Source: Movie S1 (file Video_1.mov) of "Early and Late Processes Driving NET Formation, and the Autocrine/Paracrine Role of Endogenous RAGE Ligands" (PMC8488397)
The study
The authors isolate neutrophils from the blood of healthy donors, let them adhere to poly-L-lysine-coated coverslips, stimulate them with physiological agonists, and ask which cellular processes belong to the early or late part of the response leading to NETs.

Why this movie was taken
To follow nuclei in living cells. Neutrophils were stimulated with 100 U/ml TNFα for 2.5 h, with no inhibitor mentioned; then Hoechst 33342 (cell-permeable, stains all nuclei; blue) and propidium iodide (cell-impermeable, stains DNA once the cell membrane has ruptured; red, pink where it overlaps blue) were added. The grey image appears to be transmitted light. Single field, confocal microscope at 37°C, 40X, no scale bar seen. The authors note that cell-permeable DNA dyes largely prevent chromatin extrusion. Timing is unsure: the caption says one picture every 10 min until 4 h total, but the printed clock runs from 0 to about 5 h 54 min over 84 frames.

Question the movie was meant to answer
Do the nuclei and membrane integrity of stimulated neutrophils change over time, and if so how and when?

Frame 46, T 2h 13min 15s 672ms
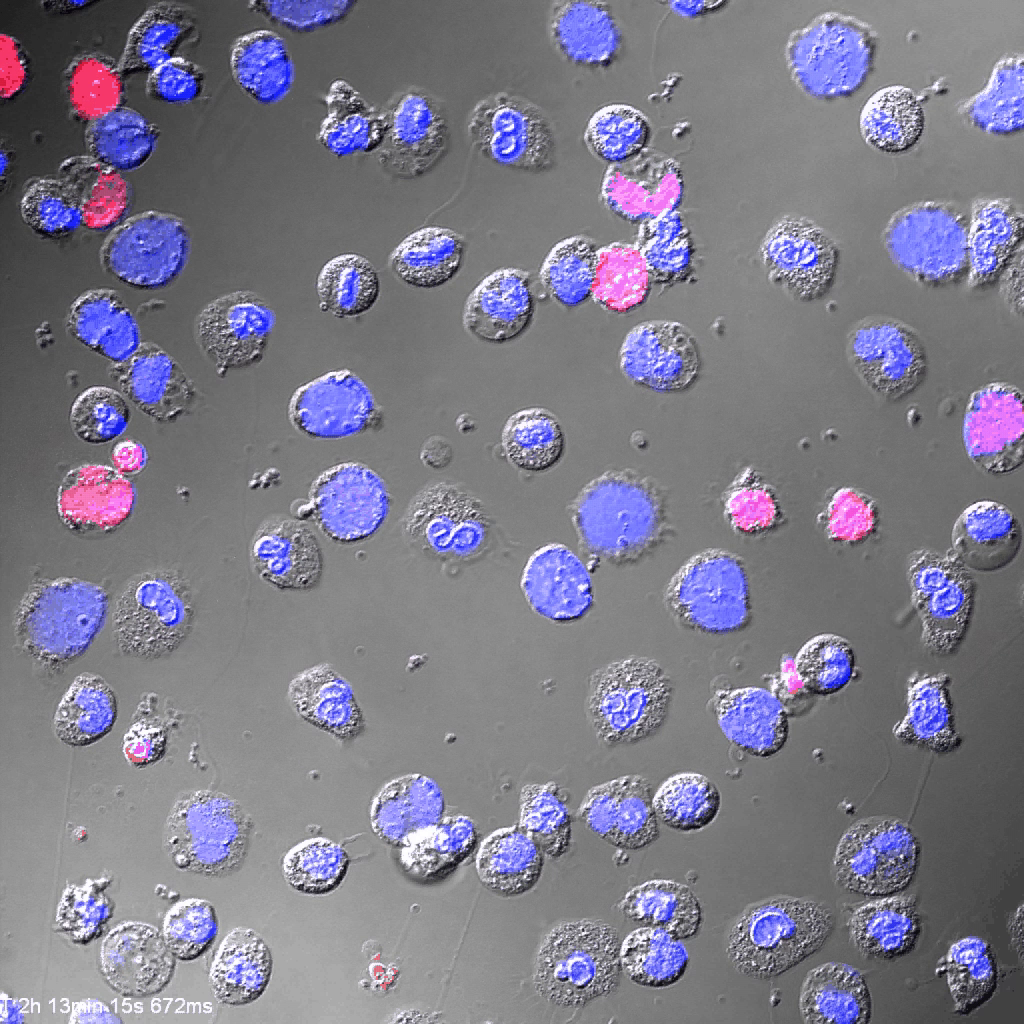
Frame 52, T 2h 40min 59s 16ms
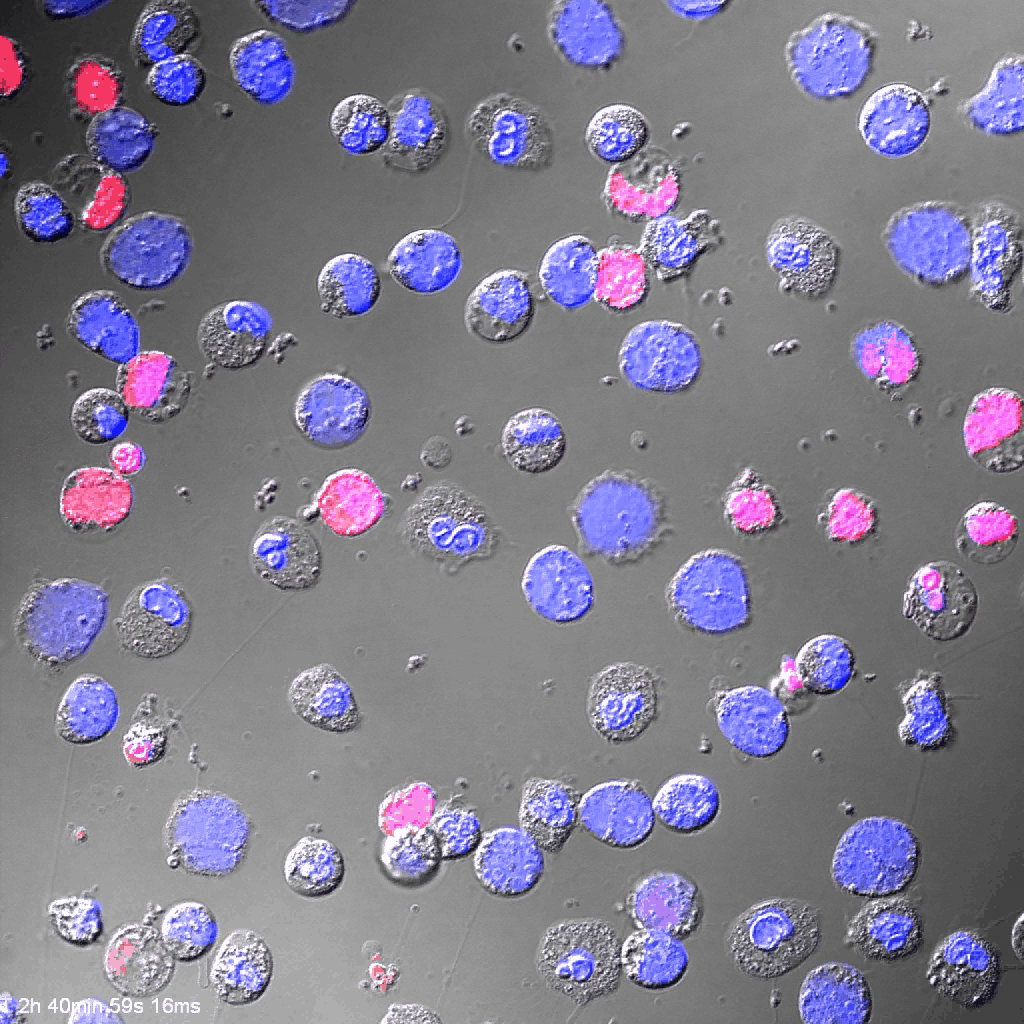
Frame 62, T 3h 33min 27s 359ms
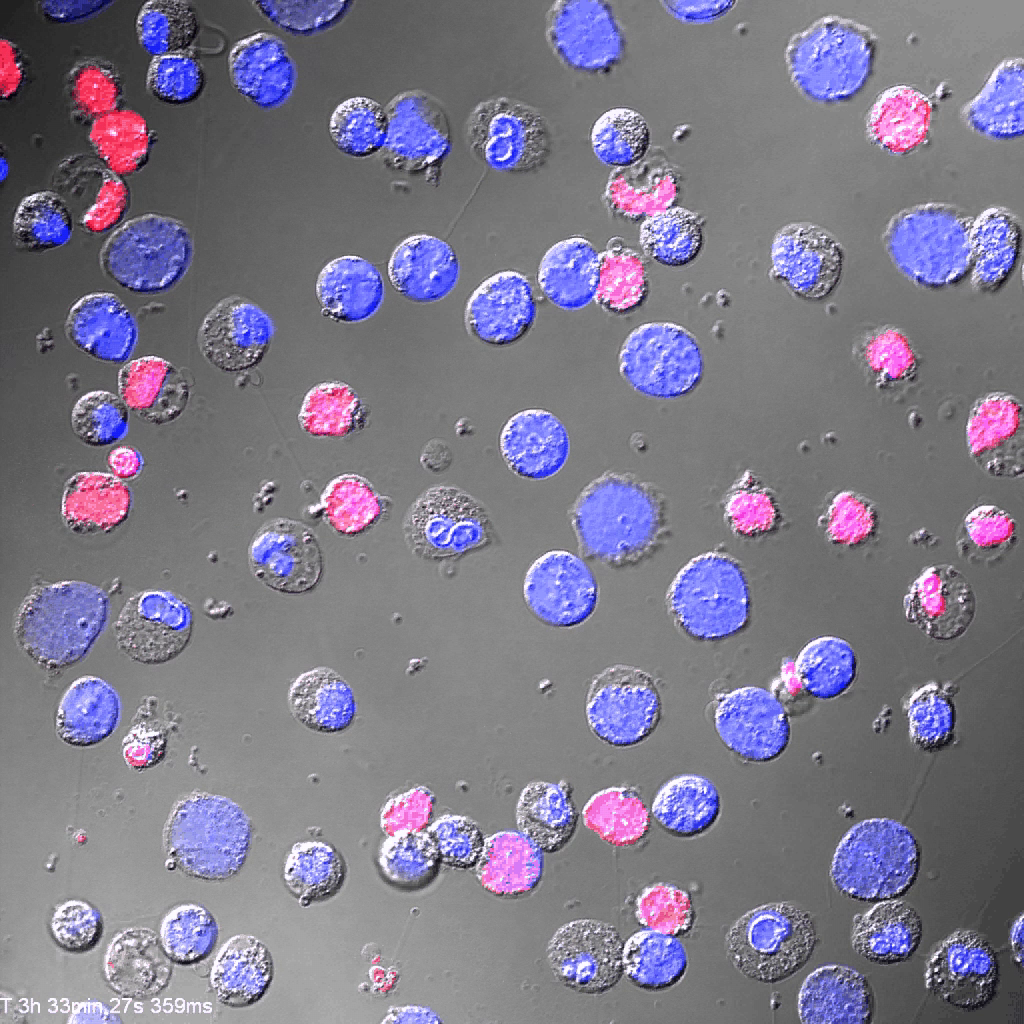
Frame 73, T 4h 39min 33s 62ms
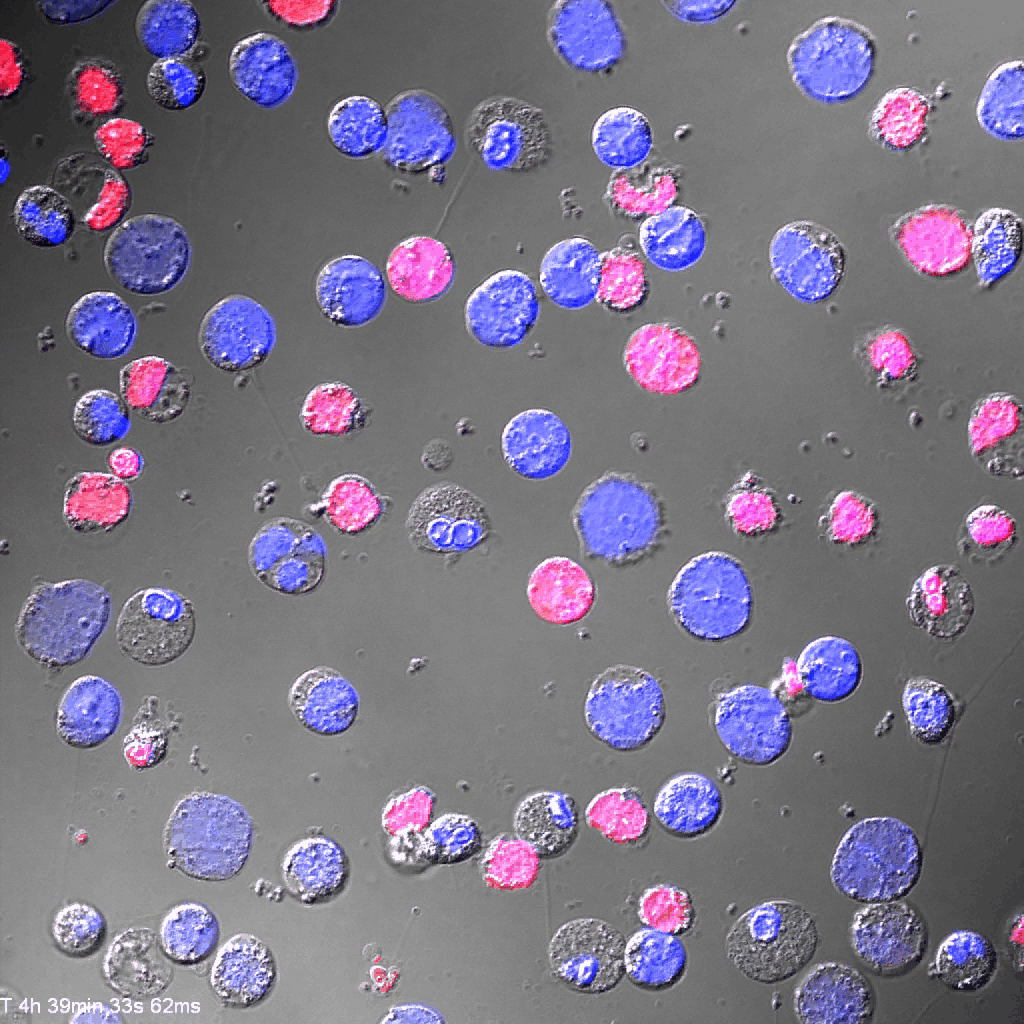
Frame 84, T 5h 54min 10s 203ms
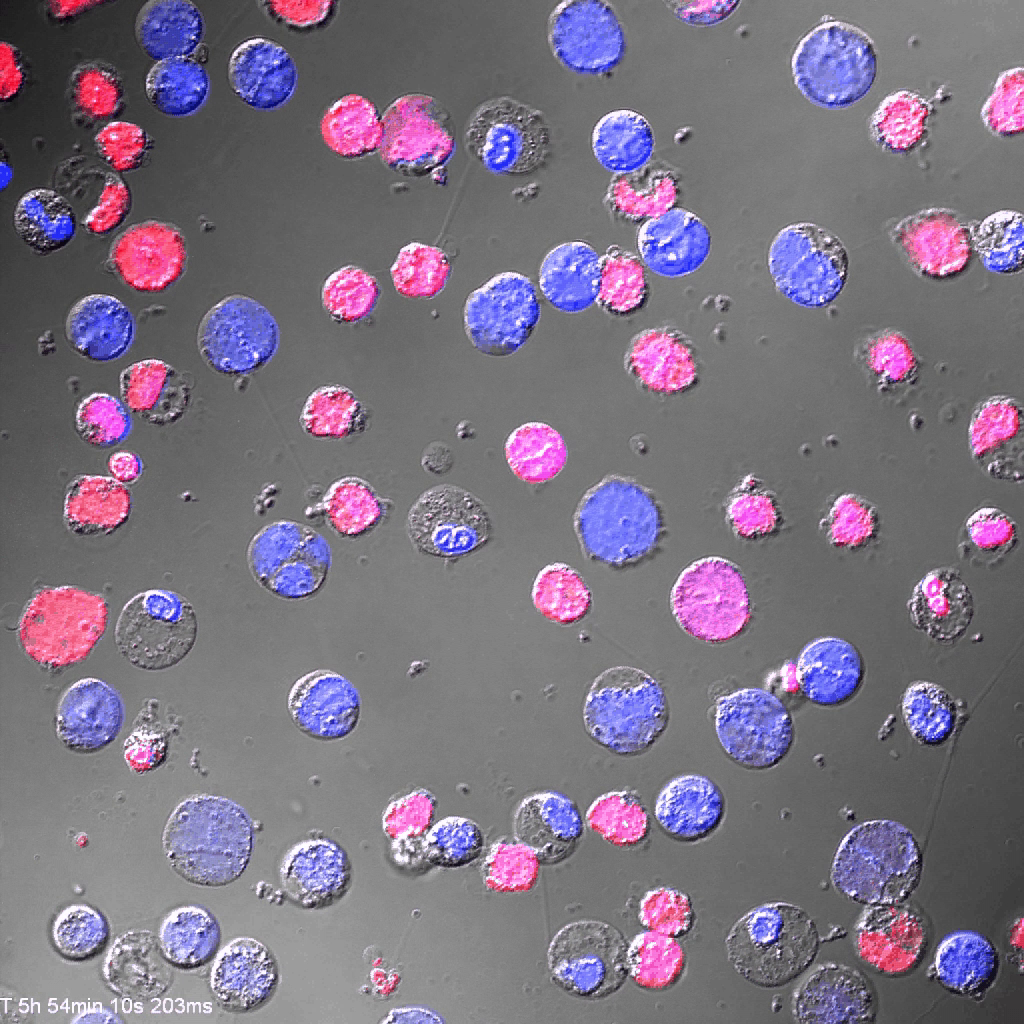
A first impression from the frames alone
Chromatin that fills the cell draws in after membrane rupture instead of bursting outward. Seen: after propidium iodide entry, swollen DNA in several cells shrinks and its margin roughens (angular cell from frame 53; touching pair from frames 72-76; first ruptured cells in earlier frames). The broad left-edge cell stained near frames 79-81 keeps its area. Knowledge: chromatin is a charged polymer that expands at low divalent-cation levels and compacts as Ca2+ or Mg2+ rises; cell-permeable DNA dyes restrain extrusion. Inference: rupture may let medium cations collapse a gel held swollen by sealed-cell conditions, so membrane failure alone need not drive extrusion. Loss of membrane tension, detachment, or dye binding are alternatives.

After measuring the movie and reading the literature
Swollen neutrophil DNA shrinks after cells rupture
In one movie of dye-loaded, TNF-stimulated human neutrophils, swollen DNA shrank in projected area after the cell membrane became leaky in 16 of 19 cleanly tracked cells (to about 60% within one to two hours) instead of spilling out; the cause was not tested.

What is missing comes first: the movie has no z-stack, no dye-free label, no change of ions and a saturated red display. So the shrinkage can be measured, but its cause cannot be tested.

Neutrophils preparing to release extracellular traps unfold their nucleus until DNA fills the cell. In the standard physical account the swelling chromatin bursts the membrane and spreads further (PMC6138659). The first reader noticed that here it draws in.

The observation holds. I segmented DNA in all 84 frames and set time zero at propidium iodide entry. In 16 of 19 clean events the projected area fell below 0.9 within 30 minutes; the median was 0.74 then and 0.58 at two hours (n=12). With all tracks included, 23 of 32 fell. Unruptured swollen cells over the same minutes stayed at 1.03. Over equal 15-minute spans, the area was steady until the frame before dye entry and fell to 0.90 after it (13 cells). The transmitted-light footprint also shrank.

Not everything fits. The broad left cell kept its DNA area, though it was followed for only 34 minutes. Two clean cells whose DNA did not fill the cell first expanded, and three excluded, poorly tracked objects also grew by a third or more. The angular cell began to shrink slightly before dye entry. Roughening is clear in some of the named cells only.

I think it most likely that opening the membrane ends the swollen state and that cell remnant and dye-laden gel deflate together. The authors show that Hoechst and DAPI largely abolish trap formation (Figure S3), so 'membrane failure need not drive extrusion' can be said only for dye-treated cells. Collapse by medium calcium and magnesium is plausible, since these ions compact chromatin in permeabilised HeLa cells, but the slow course and the expanding cells count against it as the sole driver. Rounding at constant volume is weakened, not excluded: 12 of 12 cells already round at dye entry still shrank.

The paper describes the movie as ending in propidium iodide entry and reports no later shrinkage; its figures are static or count decondensed nuclei and traps. In the open literature I found permeabilised neutrophils that never expel DNA and cell-volume loss after membrane collapse with chromatin still growing, but not this contraction; one key paper could not be opened. It is one movie, one field. Next tests: z-stacks, a histone label alone, chelated divalent ions.

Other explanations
1) Divalent-cation collapse of the gel (first reader's inference); needs chelation, not possible here. For: timing after leak; Ca2+/Mg2+ compact chromatin in permeabilised HeLa cells (PMC3694102). Against: tens of minutes is slow for ion entry; some cells expand after PI entry and the broad cell does not change. As main driver 0.2.
2) PI plus Hoechst binding compacts the DNA; needs a dye-free label. For: Hoechst/DAPI suppress NETs. Against: intercalators lengthen DNA (established knowledge); the broad cell stains strongly without shrinking. 0.15.
3) Rounding, detachment or a focus change at constant volume; needs a z-stack. For: angular cell rounds just before PI; the flat broad cell does not shrink. Against: 12/12 already round cells shrink; 0.58 of the area at constant volume needs about 1.7 times the height. 0.2.
4) DNA loss by digestion or leakage; needs unsaturated intensities. No outflow seen. 0.1.
5) Segmentation or dye-exchange artefact. Against: union mask, threshold test, transmitted-light footprint. 0.03.
Overlapping accounts; numbers do not sum to 1.

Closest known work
Nearest: PMC6138659 (opened; Neubert 2018): per-cell chromatin area during PMA/LPS/ionophore NETosis with 1.62 µM Hoechst; DNA fills the rounded cell and at rupture area INCREASES again. Same: swelling to fill, then rupture. Differs: opposite sign after rupture; here TNF, late Hoechst plus PI. Left as new: contraction after PI entry.
PMC5529471 (opened): neutrophils with S. aureus turn Sytox-positive without expelling DNA. Same: leak without extrusion. Differs: toxin death; no shrinkage in passages read.
PMC10285529 (opened): permeabilised-membrane neutrophils span the areas of earlier stages; no single-cell contraction in passages read.
PMC10418979 (opened): fixed cells; with PMA, CELL volume falls 28% after membrane collapse while chromatin volume grows. Same: cell collapse. Differs: chromatin does not contract.
PMC3694102 (opened): Ca2+/Mg2+ compact chromatin in permeabilised HeLa cells; mechanism only.
PMC10626426 (opened): compact NET-like structures; no contraction sequence in passages read.
PMC7132277 (Thiam 2020) could not be opened; a prior report there is not excluded.

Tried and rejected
Drift or focus: simultaneous unruptured cells do not shrink. Selection of clean tracks: with all tracks the effect remains but weaker in count, 23/32. Shrinking before rupture as the rule: a check suggested it for several cells, but that window included the rupture interval; ending one frame earlier only 2/18 were declining. Threshold 10 rejected because it merges neighbours. Area against shrinkage: none (rho -0.04). Onset and dwell against shrinkage: weak (rho 0.47, 0.49; p 0.04, 0.03, uncorrected), not claimed. DNA mass: not measurable, saturated display.

